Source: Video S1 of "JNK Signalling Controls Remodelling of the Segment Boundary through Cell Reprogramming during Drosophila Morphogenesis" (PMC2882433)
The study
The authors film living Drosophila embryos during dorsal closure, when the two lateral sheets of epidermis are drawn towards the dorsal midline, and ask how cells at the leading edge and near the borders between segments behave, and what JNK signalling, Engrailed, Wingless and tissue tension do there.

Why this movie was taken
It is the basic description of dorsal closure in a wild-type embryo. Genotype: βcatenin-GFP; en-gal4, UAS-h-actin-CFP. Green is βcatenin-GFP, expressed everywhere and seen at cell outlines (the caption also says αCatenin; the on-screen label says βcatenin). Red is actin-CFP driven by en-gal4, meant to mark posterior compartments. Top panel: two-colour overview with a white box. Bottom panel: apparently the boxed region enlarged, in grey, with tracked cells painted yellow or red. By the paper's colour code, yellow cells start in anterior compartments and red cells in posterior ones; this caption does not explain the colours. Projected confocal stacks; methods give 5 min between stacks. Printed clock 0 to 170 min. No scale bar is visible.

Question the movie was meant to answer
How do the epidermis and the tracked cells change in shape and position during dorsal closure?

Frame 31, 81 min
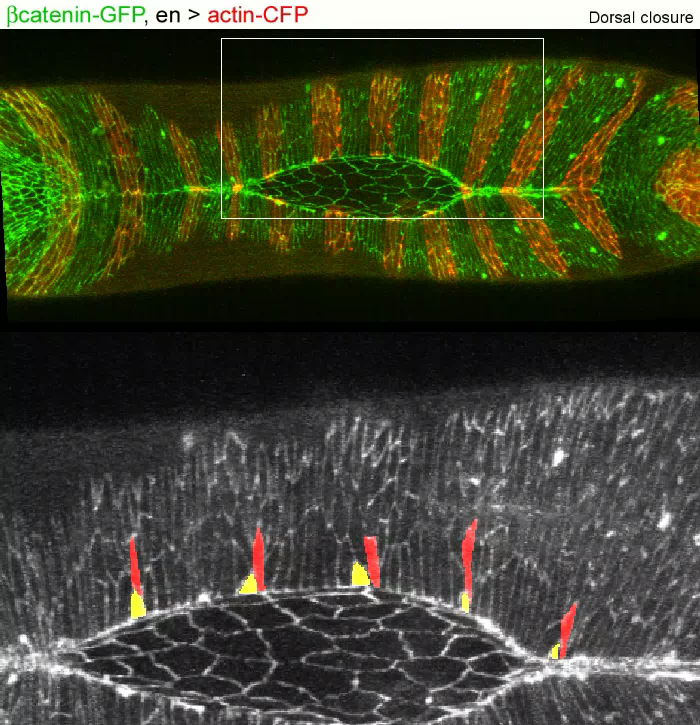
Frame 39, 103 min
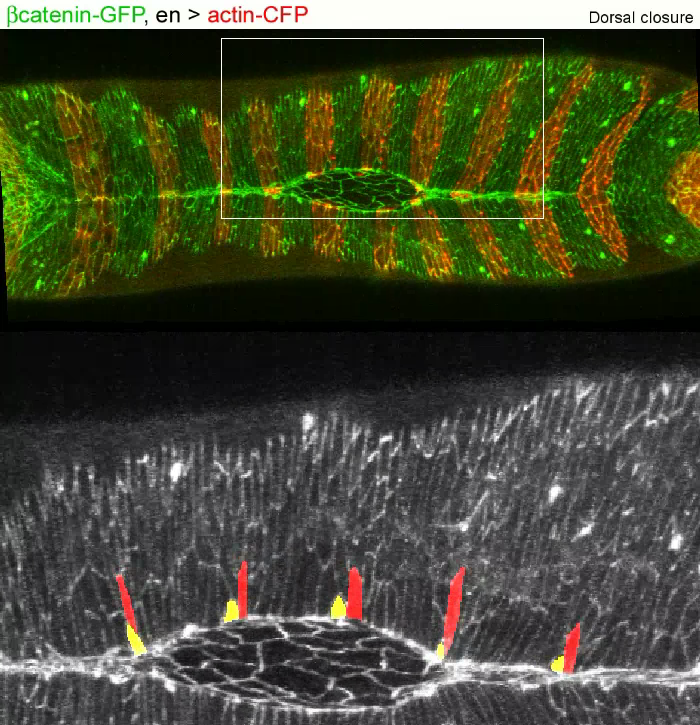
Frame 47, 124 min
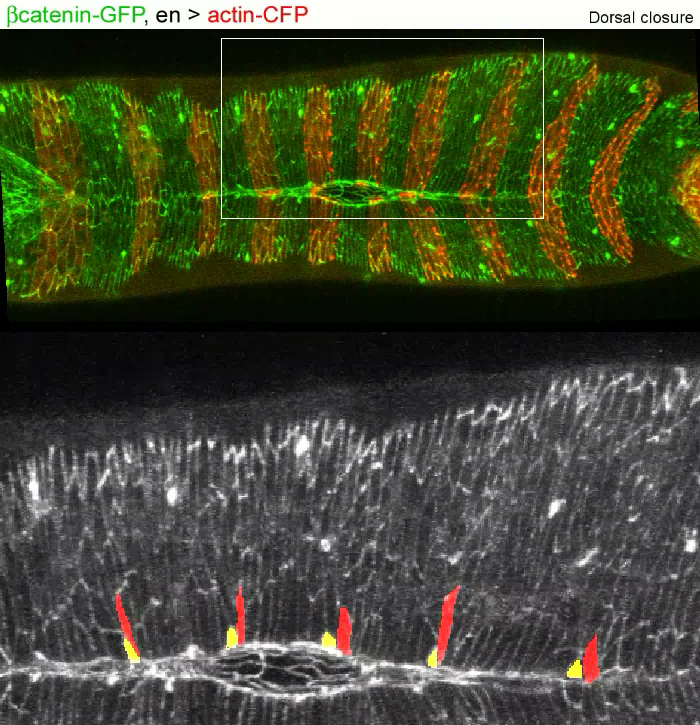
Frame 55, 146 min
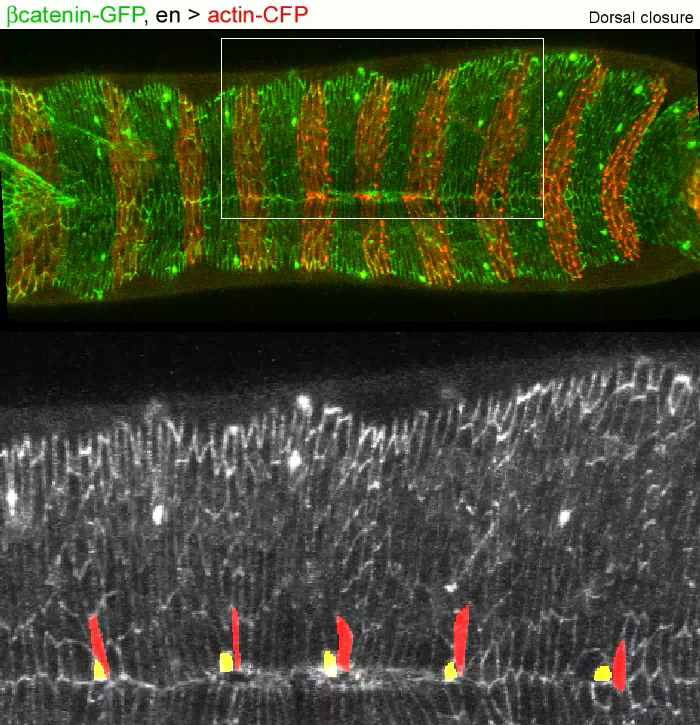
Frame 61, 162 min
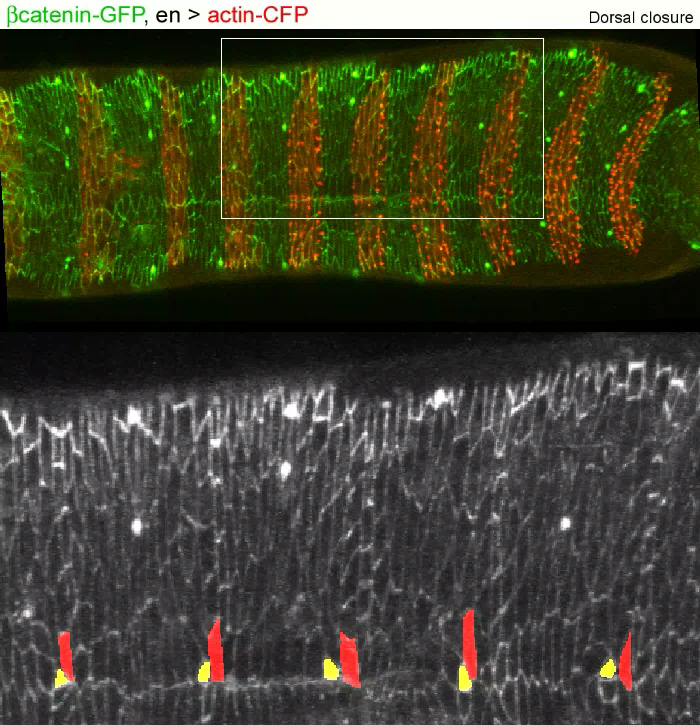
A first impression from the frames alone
Segments lengthen one after another, roughly as local closure finishes, rather than all together. Seen, by eye from the sheets: the gap between the fourth and fifth pairs lengthens by roughly half between about 81 and 124 min (labels), while the amnioserosa is still exposed and the other three gaps barely change. The first-second and third-fourth gaps lengthen mainly after about 124 to 130 min. The second-third gap, around the last pit, lengthens last, at about 148 to 160 min. Inference: zipping or edge tension may hold each segment short until its stretch of edge has sealed, and the tissue then yields. This refines the earlier reading of one late axial stretch. Head involution alone would not easily explain why a rear segment lengthens first.

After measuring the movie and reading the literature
Fly segments pinch, then lengthen, as they seal
In one normal fly embryo, as the two sides of the back zip together from both ends, body segments are first squeezed a little along the forming seam and then lengthen there by roughly a third to a half, those near the ends before those in the middle.

No test of cause was possible: nothing here measures tension after sealing, delays a corner or blocks head involution, and there is one wild-type embryo. What follows is a description, with an inferred cause.

During dorsal closure two corners zip the epidermis shut from front and rear. The first reader saw segments lengthen one after another as they seal. The order is real. On the printed clock (the sheet times were wrong) the four painted gaps reach half of their rise at about 111 (gap 4-5), 134 (3-4), 138 (1-2) and 148 min (2-3), and red cells give the same order. Part of the gain in gap 4-5 is tilt: 1.7-fold horizontally, 1.37-1.52-fold in straight line.

The reader missed that 4 of 4 gaps shorten first, by 13-20% in edge cells and 7-14% in the cells behind, near the time when a corner reaches their first boundary. In gap 4-5 cell outlines crowd and then spread with a roughly constant count; the other gaps were weaker or unusable.

Engrailed stripes are independent of the painting. Beside the seam, 7 of 8 segments lengthen on both flanks, from the rear (A6, A5, A4) and the front (T3 and A1, A2, A3), with A4 noisy on the lower flank. A7 rises but falls back, and A6 loses much of its gain by 170 min. Lateral tissue of gap 4-5 grows only 11% while its seam grows by a third or more, so a whole-embryo stretch does not explain the early rises. After 124 min lateral gap 2-3 grows 19%, so a general stretch joins in.

In Video S6, labelled as lacking intercalation, 4 of 4 gaps dip and recover in the same ends-to-middle order, but the net gain over the early length is small. This weakens the case for lasting lengthening, while suggesting that intercalation is not required for the dip and recovery.

Release of a contracted edge behind the zipper, plus a later general stretch, fits best. It agrees with a published account of fused interfaces relaxing and losing actin and myosin. The reader's stricter version fails: gap 4-5 starts before its front boundary seals, and three gaps that finish sealing together lengthen at different times.

The source paper plots closure order, and its stage 15 still looks longer, but it does not report this sequence in what I read. Older papers likely to bear on it were out of reach. Cutting the seam just behind one corner, with myosin imaged in several embryos, would decide.

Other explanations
1. Tilt or curvature only, about 10%. Straight-line distance leaves 1.37-1.52x in gap 4-5, and lateral stripes show no matching rise. Depth slope at the corner was not measurable in projections and could inflate both the dip and the recovery.
2. One whole-embryo stretch (head involution), about 10% alone, likely as an added part. For: lateral gap 2-3 +19% after 124 min; T3 keeps growing. Against: early rises of A6 and A5 at the seam with lateral +11%.
3. Intercalation adds the length, under 5%. Against: count near 11-13 while spacing widens (one gap, noisy); same order of dips in S6, labelled 'no intercalation' by the authors (I did not recheck that label).
4. Active spreading or pull by neighbouring segments, about 10%. Same kinematics; needs cuts or myosin imaging.
5. A timetable set by segment identity that coincides with sealing, about 5-10%. One order of closure cannot exclude it.
6. Clock or painting error. The clock was wrong on the sheets, but the order stands on the printed clock and in unpainted stripes. Rejected.

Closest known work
PMC6469929 (eLife 2019; passages opened) is nearest. Same: fusing-front width changes within each segment; straight seam interfaces relax and lose actin and myosin after fusion; cell-shape change adjusts interface length. Different: it concerns matching of left and right flanks at fusion. Left as possibly new: whole segments dipping and then lengthening 30-50% along the seam in an ends-to-middle order. I did not read that paper in full or view its figures, so it may show this.
PMC5344535 (passages opened): zipping zones and Hox control of closure; no segment lengthening in those passages.
PMC5851697 (passages opened): seaming by microtubules; it cites Czerniak et al. 2016 on epidermal spreading and segment positioning in head involution, which I could not open and which may cover the late stretch.
PMC9148979 (abstract only): epidermis resisting amnioserosa pull; a different question.

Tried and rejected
Sheet times replaced by the printed clock. Horizontal gaps replaced by straight-line distance. First stripe tracker mis-linked stripes and its bands were not at the seam; re-measured beside the seam. Automatic seam height was noisy, so sealing was judged by eye. Outline spacing failed in gap 1-2. S6 frames 10-11 miss a painted cell and were ignored. My first draft counted A7 as lengthening and put the dip at 15-20%: A7 is withdrawn because it falls back on both flanks, and the dip is 7-20% by marker. Searches did not retrieve Peralta or Czerniak.

